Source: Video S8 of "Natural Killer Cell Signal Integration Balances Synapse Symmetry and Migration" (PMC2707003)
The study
The authors put human NK cells on target cells or on glass coated with antibodies or ligands, and ask how signals from the integrin LFA-1, the activating receptor NKG2D and the inhibitory receptor NKG2A bear on cell shape, actin and movement.

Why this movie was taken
It belongs to the experiments on slides coated with receptor ligands. Cells of the human NK line NKL, expressing membrane-bound YFP (YFP-mem, green, marks the cell membrane), were added to glass coated with ICAM-1 (ligand of LFA-1) together with MICA (ligand of NKG2D). The MICA concentration used here is not stated. A companion movie shows ICAM-1 alone. Three panels, imaged at the slide surface by confocal microscopy: left, bright field; middle, YFP fluorescence; right, apparently interference reflection (IRM, reports contact with the glass), blank white in the last frame. One frame about every 10 s; printed clock 0 to 20 min. Each field 246 × 246 µm; scale bar 20 µm.

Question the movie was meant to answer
How do NK cells behave, in shape and in movement, on a surface carrying both ICAM-1 and MICA?

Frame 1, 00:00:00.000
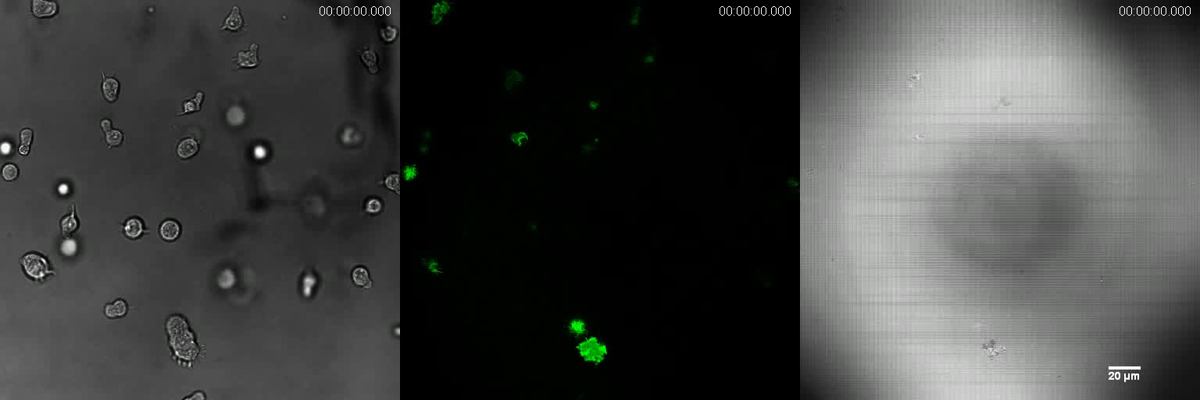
NK cells kill infected or stressed cells after gripping them, and here coated glass stands in for the target. The NKL cells' integrin LFA-1 can bind ICAM-1, giving traction for adhesion and crawling, while NKG2D can bind MICA, a stress ligand, and signal through its partner DAP10. In other work, both pathways feed into Vav1 and Rac-driven actin assembly. A cell could therefore polarise and migrate, or stop and spread evenly as it would at a synapse; the experiment asks which shape and movement result when both ligands are present.

At clock zero the population is mixed and mostly weakly attached. Several cells are round, and some lie out of focus, probably still settling. Others are already pear-shaped or carry a narrow projection, so polarity exists in some cells, though one frame cannot show whether they crawl. YFP-mem at the glass is mostly small patches, which suggests limited membrane contact, although expression also differs between cells. The largest elongated body, possibly two touching cells, has a ragged edge at one end, where YFP-mem is strong and interference reflection shows a mottled, uneven contact. Small reflection patches lie beneath or at the edge of a few other cells, so adhesion has begun locally.

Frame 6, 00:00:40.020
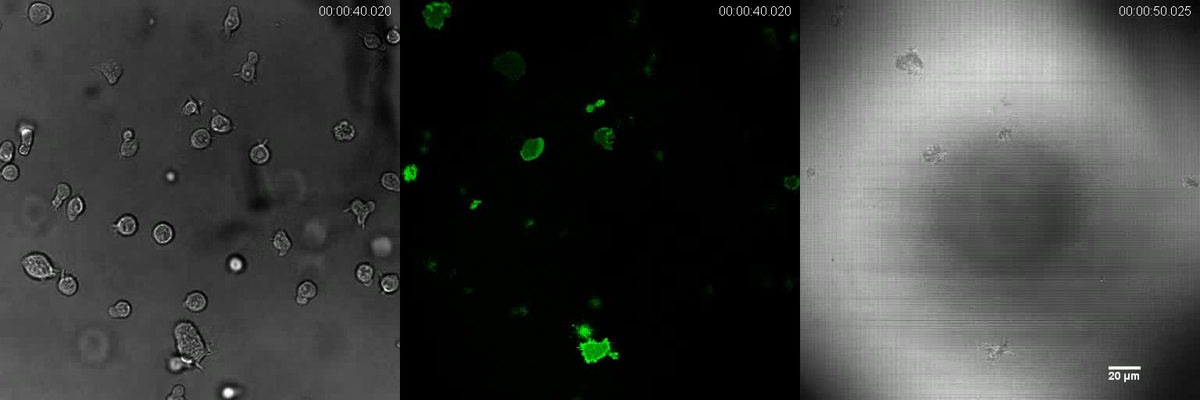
The NKL cells are settling and engaging the ligand coat, and the earliest to adhere spread with a clear front and back. In one cell, YFP-mem grows in 40 s from a small crescent to a filled footprint about 15 µm across. It extends away from a rounded knob that stays at the opposite end, probably a uropod, and interference reflection beneath it enlarges too. A dimmer neighbour opens into a broad fan, and its contact shifts by roughly 10 µm, so attachment and displacement seem to overlap rather than follow in sequence. Growth this fast fits actin-driven lamellipodia on newly bound LFA-1, perhaps reinforced by NKG2D, but this movie alone cannot separate the two inputs.

Other cells come into focus as they land, and several remain round with little contact, so differences between cells partly reflect arrival time. The largest body largely stays put while its ragged margin keeps remodelling. Sustained migration is not yet established.

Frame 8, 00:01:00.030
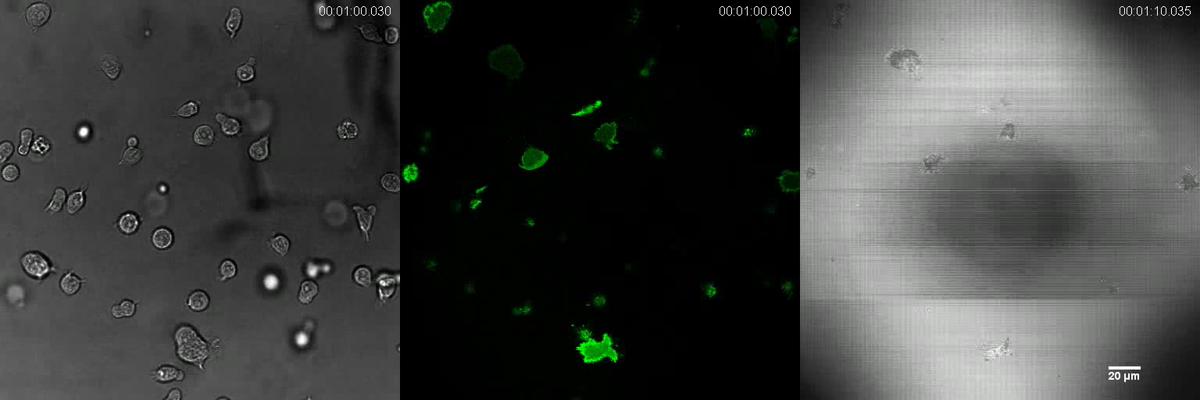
Some of the attached NKL cells now appear to crawl rather than only spread. In the early spreader, the broad front advances away from the rounded knob, and the knob follows by about 4 µm in 20 s. The YFP-mem footprint and interference patch shift about 5 µm in the same direction. This whole-cell movement supports the uropod reading: actin probably pushes the front on newly bound LFA-1, while myosin-driven contraction and adhesion release bring up the rear. The dim fan-shaped cell widens and creeps forward more modestly.

Polarisation also proceeds in later cells. One small cell's two separate YFP-mem spots join into a single streak nearly 20 µm long as its body elongates, probably as new adhesion bridges the contacts. Fresh contact patches appear beneath other cells, one confirmed by interference reflection, so recruitment continues. Several round cells stay put, and the largest body extends its margin without moving off. The ligand pair therefore permits motility here, but its persistence and NKG2D's contribution remain open.

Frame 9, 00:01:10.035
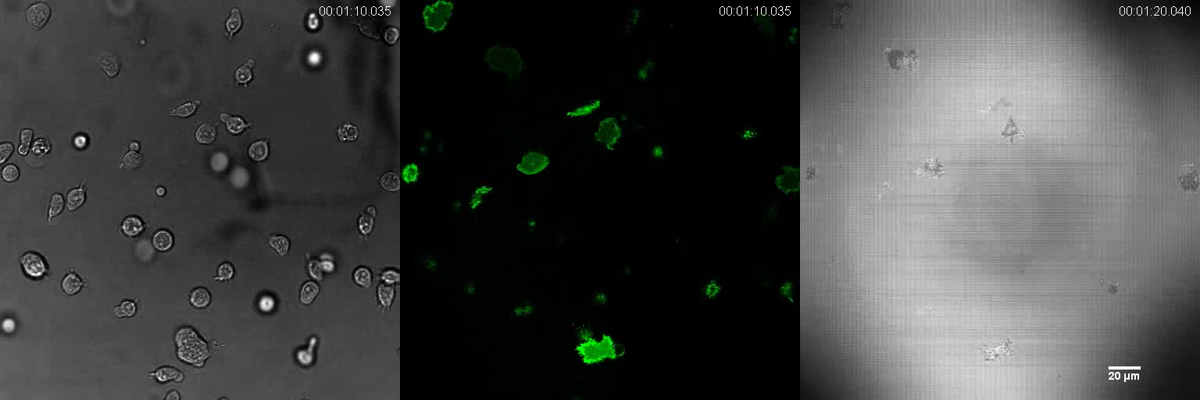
The attached NKL cells keep advancing their contacts while newer arrivals build theirs. In the early spreader, the YFP-mem footprint and interference patch shift together by another 3 µm or so, again away from the rounded knob, which follows. Movement has thus kept one direction across successive intervals, consistent with continued protrusion at the front and release at the rear, though persistence over minutes is untested.

The narrow streak-like cell broadens its footprint, and in another elongated cell two YFP-mem spots become one larger patch, probably as membrane between initial attachments reaches the ligand coat. A later cell's contact also enlarges in both YFP-mem and interference, supporting real adhesion. Not all shape change is extension: one round cell loses its narrow projection, and a forked cell becomes more compact, so protrusions are being withdrawn as well as built. The largest body again remodels its margin without leaving. Several round cells still show little spreading, so the response remains mixed.

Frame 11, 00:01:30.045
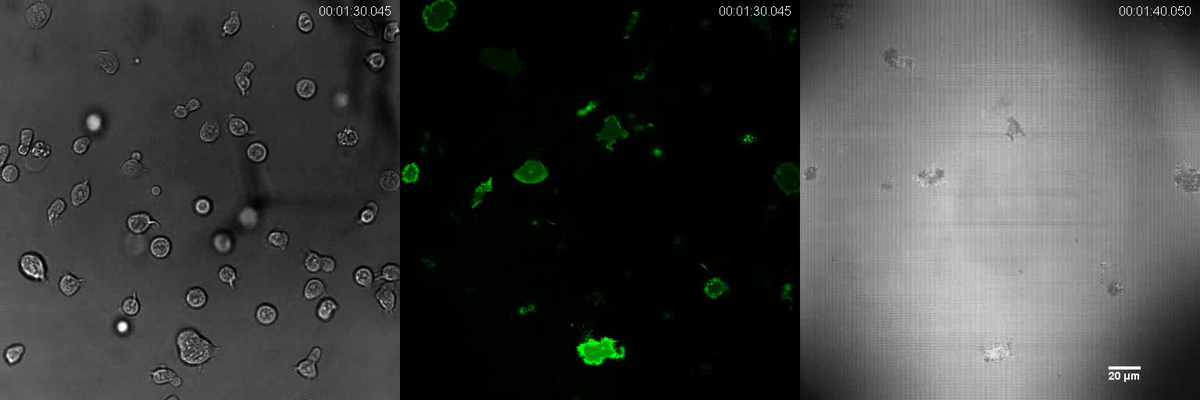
The early spreader is now clearly crawling. Its YFP-mem footprint, its interference patch and the knob behind it each move about 5 µm in 20 s, along the same line as before. The footprint has become a half-moon, with a broad convex front and a flatter rear, as expected if Rac-driven actin assembly spreads across one front while contraction and LFA-1 release straighten the back.

Other cells polarise without such a footprint. A round cell draws out a narrow tail within 20 s, and tiny YFP-mem spots show only slight contact, one of them beneath the tail. Polarity can thus precede broad spreading.

Adhesion is also reversible: the streak-like cell loses almost half its contact length, mainly from one end, and its body pinches into two lobes, so its earlier broadening did not last. Meanwhile a later cell's contact widens from about 9 to 13 µm, fairly evenly. The largest body fills a gap at its margin but stays put, and more round cells land, so the response remains mixed.

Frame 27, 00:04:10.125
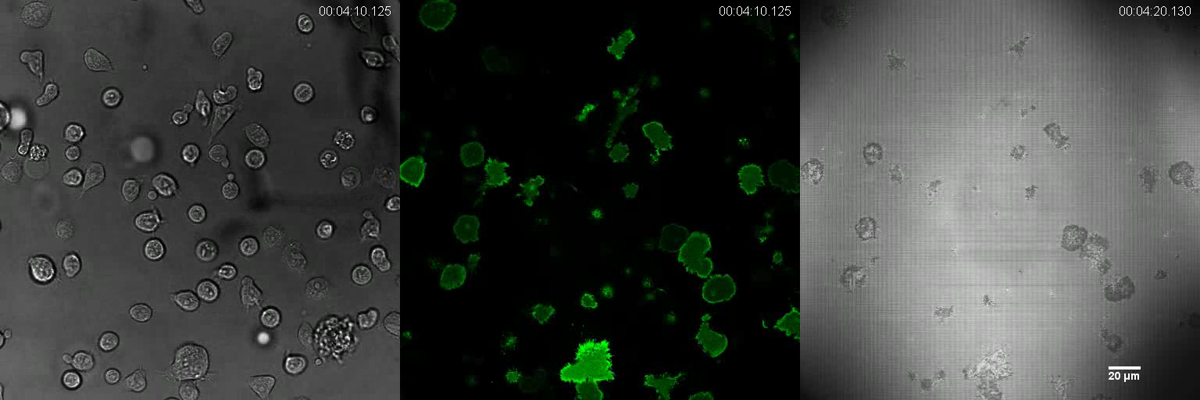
The NKL population is shifting from brief crawling to spreading in place. The early spreader's footprint and interference patch travel about 10 µm until roughly 2:20, then stall. Its half-moon shrinks to a ragged patch, so its steady front-rear polarity did not last. A second crawler, the elongated cell whose two contacts had merged, advances about 12 µm with a broad front and trailing tail while its footprint doubles, then stalls from about 2:40 with its tail drawn into thin strands. The streak-like cell keeps only a small contact about 13 µm long and does not advance. The dim fan-shaped cell instead narrows into a long spindle with patchy contact.

Many newer cells skip crawling. One contact grows nearly evenly from about 7 to 15 µm in under a minute, then holds its size and place; the later cell already widening at 1:30 also becomes a rounded, stationary disc. Dark interference rims around mottled centres suggest close peripheral contact, as in a synapse. Probably actin now pushes outward all around, with integrin adhesion resisting displacement. NKG2D signalling through DAP10 and Vav1 could promote this, but testing that needs the ICAM-1-alone movie. The largest body also spreads, gaining a fringe of short protrusions.

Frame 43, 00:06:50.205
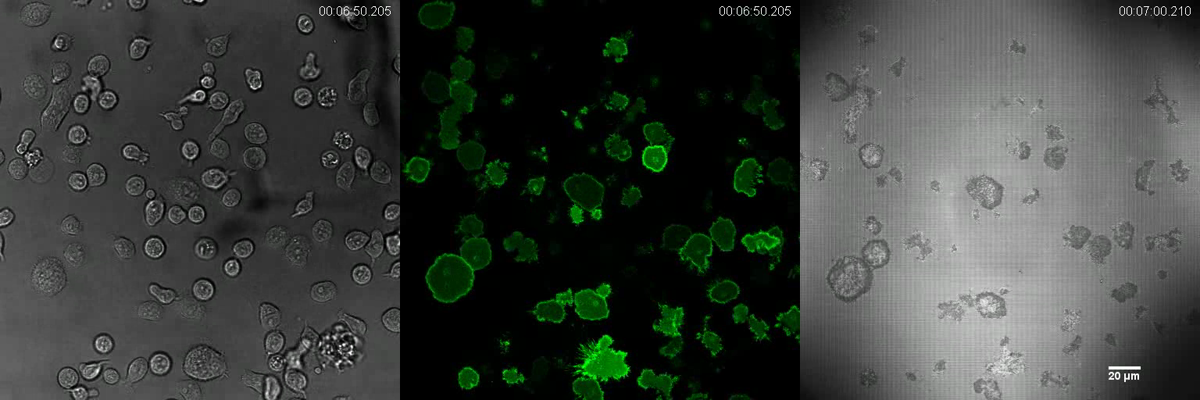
Spreading in place now dominates among newly attached NKL cells. One contact grows outward from about 16 µm to 28 µm across within a minute, then barely enlarges or moves. Another starts as separate YFP-mem patches with an open crescent, then fills into a disc over 20 µm wide by about 6:00. A brighter cell rounds up its two-lobed contact in about 90 s. This fast-then-slow course suggests actin pushes out all around until membrane tension or available membrane limits it. Interference reflection gives the large discs dark rims and mottled centres, supporting tight peripheral adhesion.

Spread contacts are not all stable. The notched cell and a neighbour pull back one side, leaving comb-like YFP-mem strands, probably retraction fibres still held by LFA-1 or NKG2D. A fan-shaped cell loses its broad front and shrinks to a small spiky patch with almost no net travel, so contraction meets adhesion that holds. The largest body remains anchored, its fringe lengthening. A few cells still look elongated, so the response stays mixed.

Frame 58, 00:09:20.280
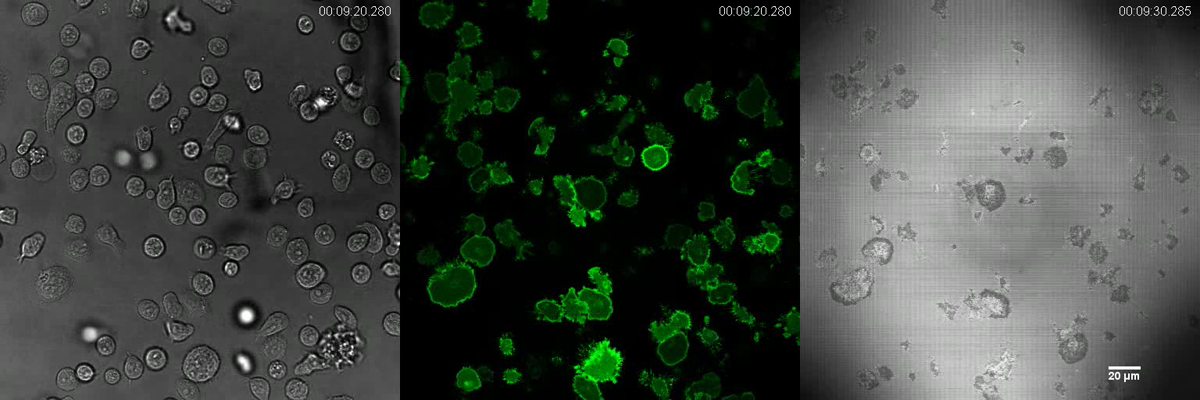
Established spread contacts are now partly shrinking or loosening while late-arriving NKL cells still build new ones, so the stop-and-spread state is maintained dynamically. The biggest disc flattens on one side and loses its dark interference rim there, although YFP-mem still outlines most of its footprint. A smaller disc's rim also pales, while a dark contact nearby persists, which favours real local lifting over focus drift. Probably myosin contraction is now outpacing actin protrusion at some edges. The central disc withdraws one side before a brighter cell's contact appears alongside it, so crowding alone does not explain the retreat.

New spreading follows the earlier fast-then-slow course: one cell forms a dark-rimmed disc of roughly 16 µm by about 7:40, then mostly holds its size and place. Another patch grows more gradually to a compact disc.

One ragged cell gathers toward one end over about 7 µm as its trailing contacts lift and disappear, showing release without sustained crawling. The brightest small disc stays fixed. The largest body rounds up, its long spikes replaced by a shorter, denser fringe.

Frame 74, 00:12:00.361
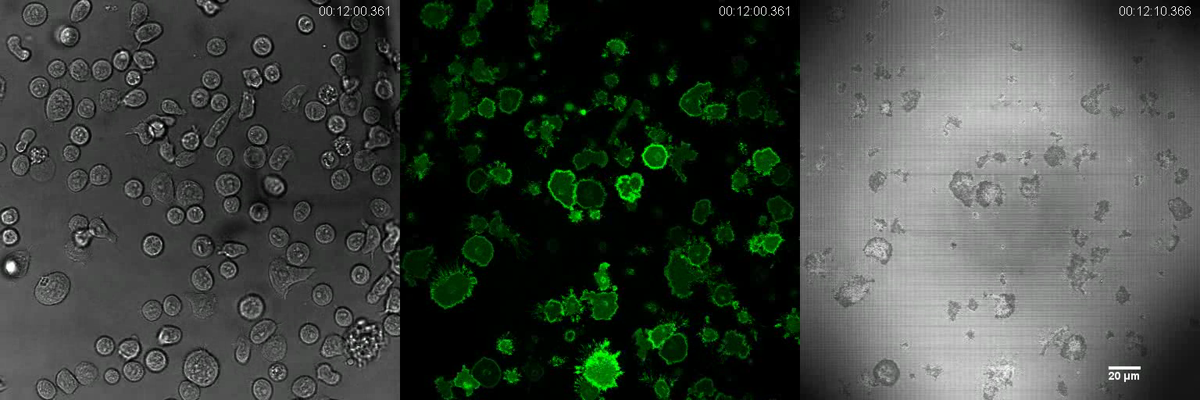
Late-attaching NKL cells still spread in place, but contacts continue to turn over. Beside the central disc, a ragged contact fills into a smooth-edged oval about 22 µm long by 10:40, then holds while interference reflection darkens beneath it. A newly landed bright cell builds a contact about 16 µm across in roughly 80 s, its lobes probably folded membrane or separate adhesion sites not yet merged.

Polarity can re-emerge briefly: a dim cell pushes a broad front about 9 µm in 50 s, then its front nearly stalls as its rear withdraws, leaving strands. Protrusion and release therefore still work, without becoming sustained crawling.

The biggest disc shrinks and gains spikes along one edge, and a half-moon contracts to a spiky patch. These are probably retraction fibres, with contraction exceeding protrusion while adhesions hold. Another dim cell spreads to about 18 µm, then partly retracts within a minute. The brightest small disc and largest body stay anchored.

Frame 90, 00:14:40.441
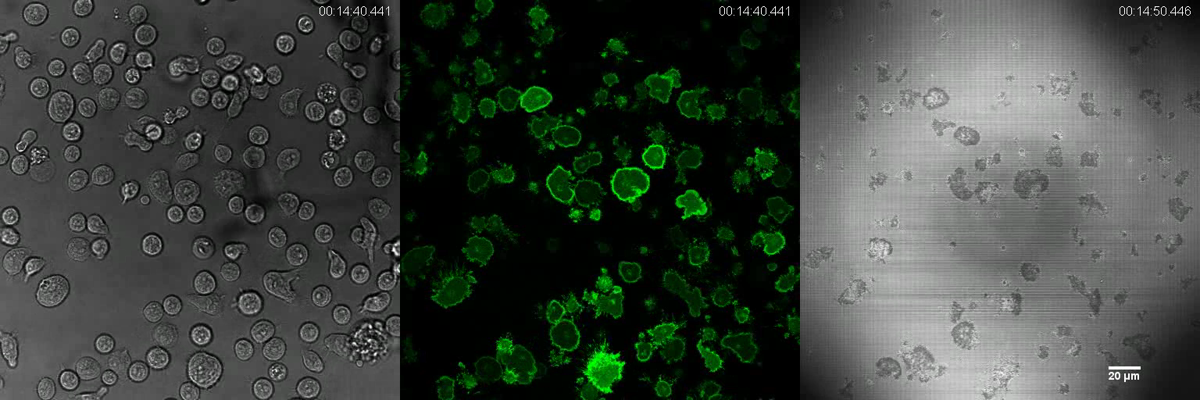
NKL cells still spread in place as they arrive, while older contacts loosen. The lobed bright cell beside the central discs fills the gaps between its lobes and grows outward to about 21 µm by 13:50, then plateaus, so separate adhesion sites have mostly merged. A fold remains where lobes met: YFP-mem there is about twice as strong as in the rest of the footprint, and interference reflection stays pale, so membrane is probably doubled and held off the glass at that spot.

A second contact grows nearly evenly from about 5 to 16 µm in under two minutes, then holds its place while its rim pales. Another bright cell spreads to nearly 20 µm within about 50 s.

A large dim disc loosens without shrinking much: its dark interference rim breaks up and is almost gone by about 14:30, although YFP-mem still covers its footprint and its edge has only turned spiky. Membrane is probably lifting before the edge withdraws.

The dim cell that had pushed a broad front shows how polarity can be lost and rebuilt. Its front advances another 15 µm or so until about 13:30, its footprint then collapses into strands, and by 14:20 it is a narrow body extending a new front in roughly the opposite direction. An older central disc opens into a C-shaped contact. The brightest small disc and largest body stay anchored.

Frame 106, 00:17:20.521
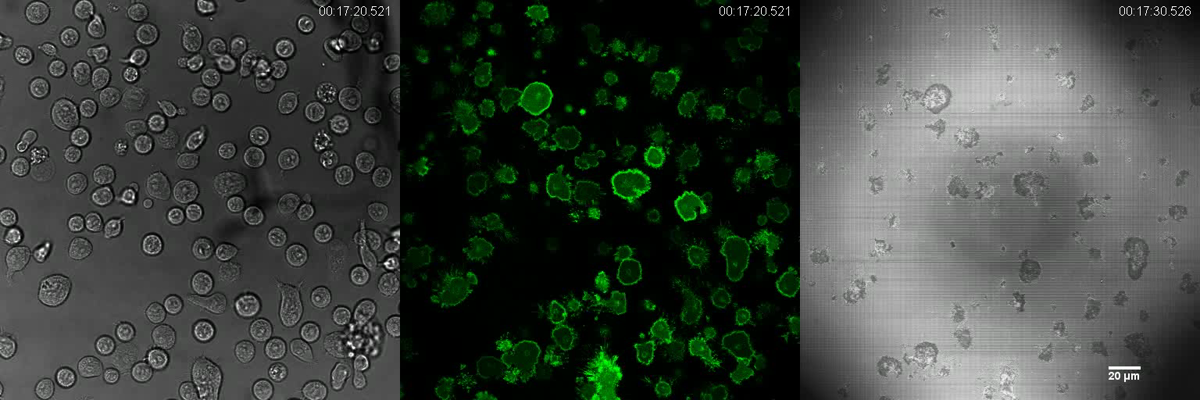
Spreading in place remains the default for arriving NKL cells, but one cell shows how polarised protrusion can break down. This dim, elongated cell pushes a broadening front about 10 µm between 14:40 and 16:00 while its rear thins into YFP-mem strands. The front then stalls and withdraws, leaving a smaller patch by 17:20. Probably actin assembly at the front fades while contraction continues, so a polarised burst does not become sustained crawling.

Nearby, a new contact reaches roughly 26 × 17 µm by 16:30 and then holds, with a dark interference rim around a paler centre, suggesting tight peripheral adhesion. An adjacent lobed cell breaks into strands as this one expands; crowding may contribute. The upper bright disc also rounds out and gains a clearer interference ring.

Another bright contact fills in by 15:10, then opens a notch from 16:00, and the C-shaped central disc shrinks. The largest body, long anchored, now elongates, so even stable adhesion can be remodelled.

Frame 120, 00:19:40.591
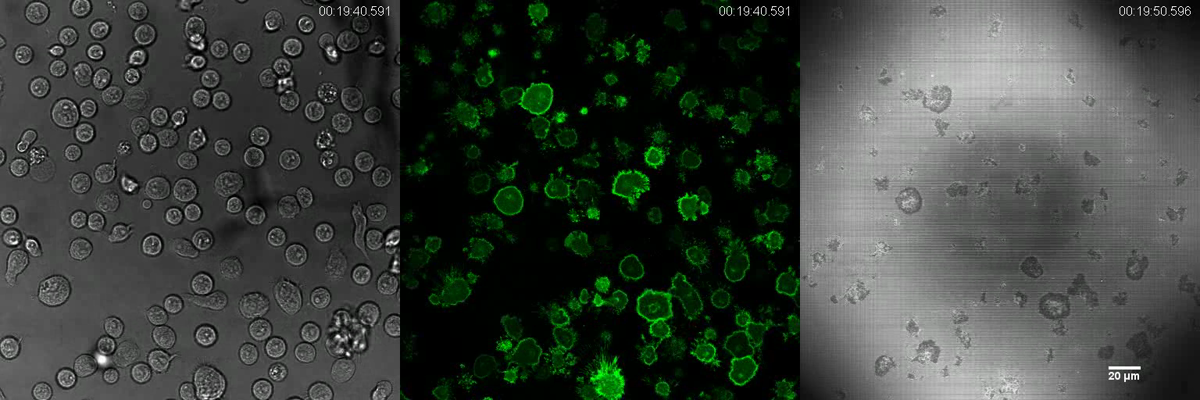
NKL cells are still mainly in the stop-and-spread state, which fresh arrivals keep renewing as older contacts fail. One new cell's interference patch grows nearly evenly from about 9 to 17 µm between 18:20 and 19:30. Its initially dark disc becomes a dark rim around a paler centre, so tight adhesion probably moves outward with the actin-rich edge while the centre loosens. A second contact expands to about 20 µm by 19:20, then plateaus with a similar ring.

Two cells nevertheless crawl. One slides off the edge of a stationary disc with a broad YFP-mem front and a thinning tail, and its footprint travels about 28 µm between 17:20 and 19:40, roughly 12 µm per minute. Its interference patch stays small and mottled, then fades near the end, so it probably adheres more loosely than the dark-contact disc it leaves. Another dim cell leaves a cluster and moves about 20 µm in 100 s before stopping. Both ligands in the coat therefore do not abolish polarised migration; these cells may have engaged less MICA, which the movie does not report.

Older cells retract. The bright central contact shrinks into spikes and its interference patch fragments, while the notched bright cell shrinks to a ragged contact, probably by contraction against persistent adhesions. The largest body rounds up again, spikes extended.

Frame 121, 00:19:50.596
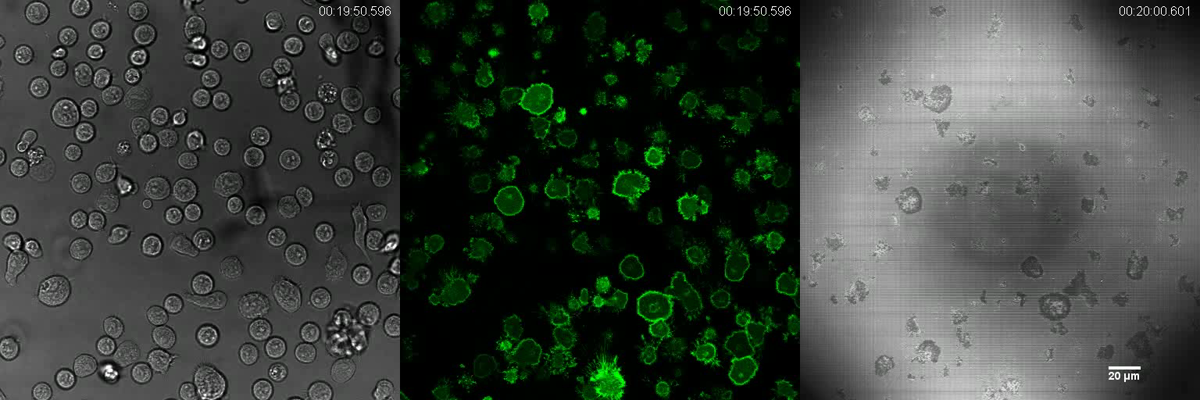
Most of the NKL population is unchanged over these 10 s, but the cell that had been crawling loses its grip. Its YFP-mem footprint drops from about 190 to 105 µm², mainly at the leading side, although bright field shows its body still extended. The broad front has probably lifted off the glass, so this polarised advance also ends. Its interference patch had already faded, though that panel runs about 10 s ahead of YFP-mem, so part of this apparent delay is timing.

The well-spread cells hold their contacts, and the cells that have already retracted stay attached. The two ring-like contacts keep their size, place and dark interference rims around paler centres, as expected if outward actin push is roughly balanced by membrane tension and contraction. The central spiky contact and the largest body also stay put, with their YFP-mem spikes still out, so adhesions probably keep resisting the pull. Small ragged contacts reshape without clear net movement, which fits individual adhesions turning over.

On this ICAM-1 plus MICA surface, stopping and spreading therefore remains the main state, and crawling lasts only minutes at most.

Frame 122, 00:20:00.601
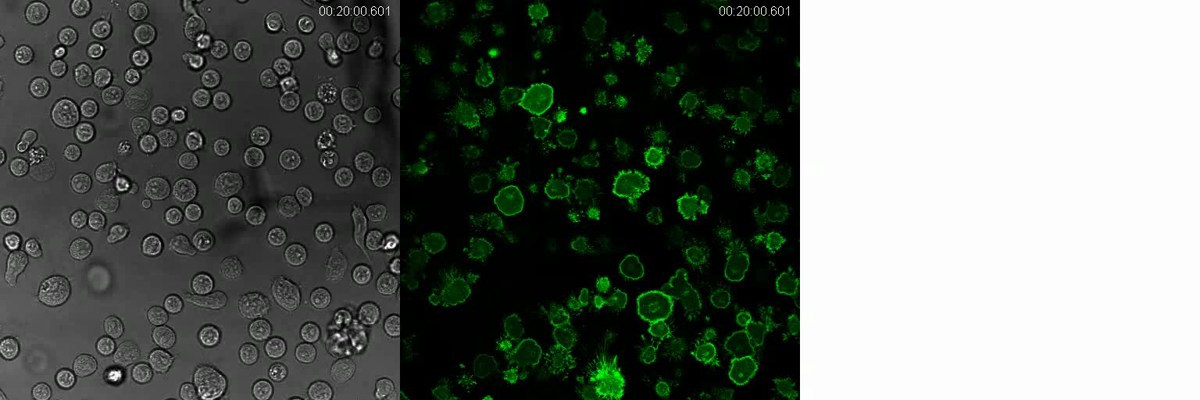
The NKL population holds its state over these last 10 s. The large, smooth-edged contacts keep their YFP-mem outlines, size and place, so outward actin push and inward tension are probably still near balance. The central spiky contact and the largest body also remain anchored with their spikes extended, and no clear crawling starts. An out-of-focus round body, probably another cell still settling, appears in bright field, so arrival may be continuing.

The interference panel is blank because it has run out of frames, consistent with its one-frame lead. It does not mean that adhesion was lost, but close contact can no longer be checked.

Over 20 min on ICAM-1 plus MICA, many NKL cells spread roughly symmetrically and stop, others stay round or poorly spread, and polarised advances last at most a few minutes. In the ICAM-1-alone companion movie, by contrast, about half of the tracked contacts keep moving more than 6 µm per minute. MICA, most likely through NKG2D, therefore probably favours this arrest, although neither movie blocks the receptor.

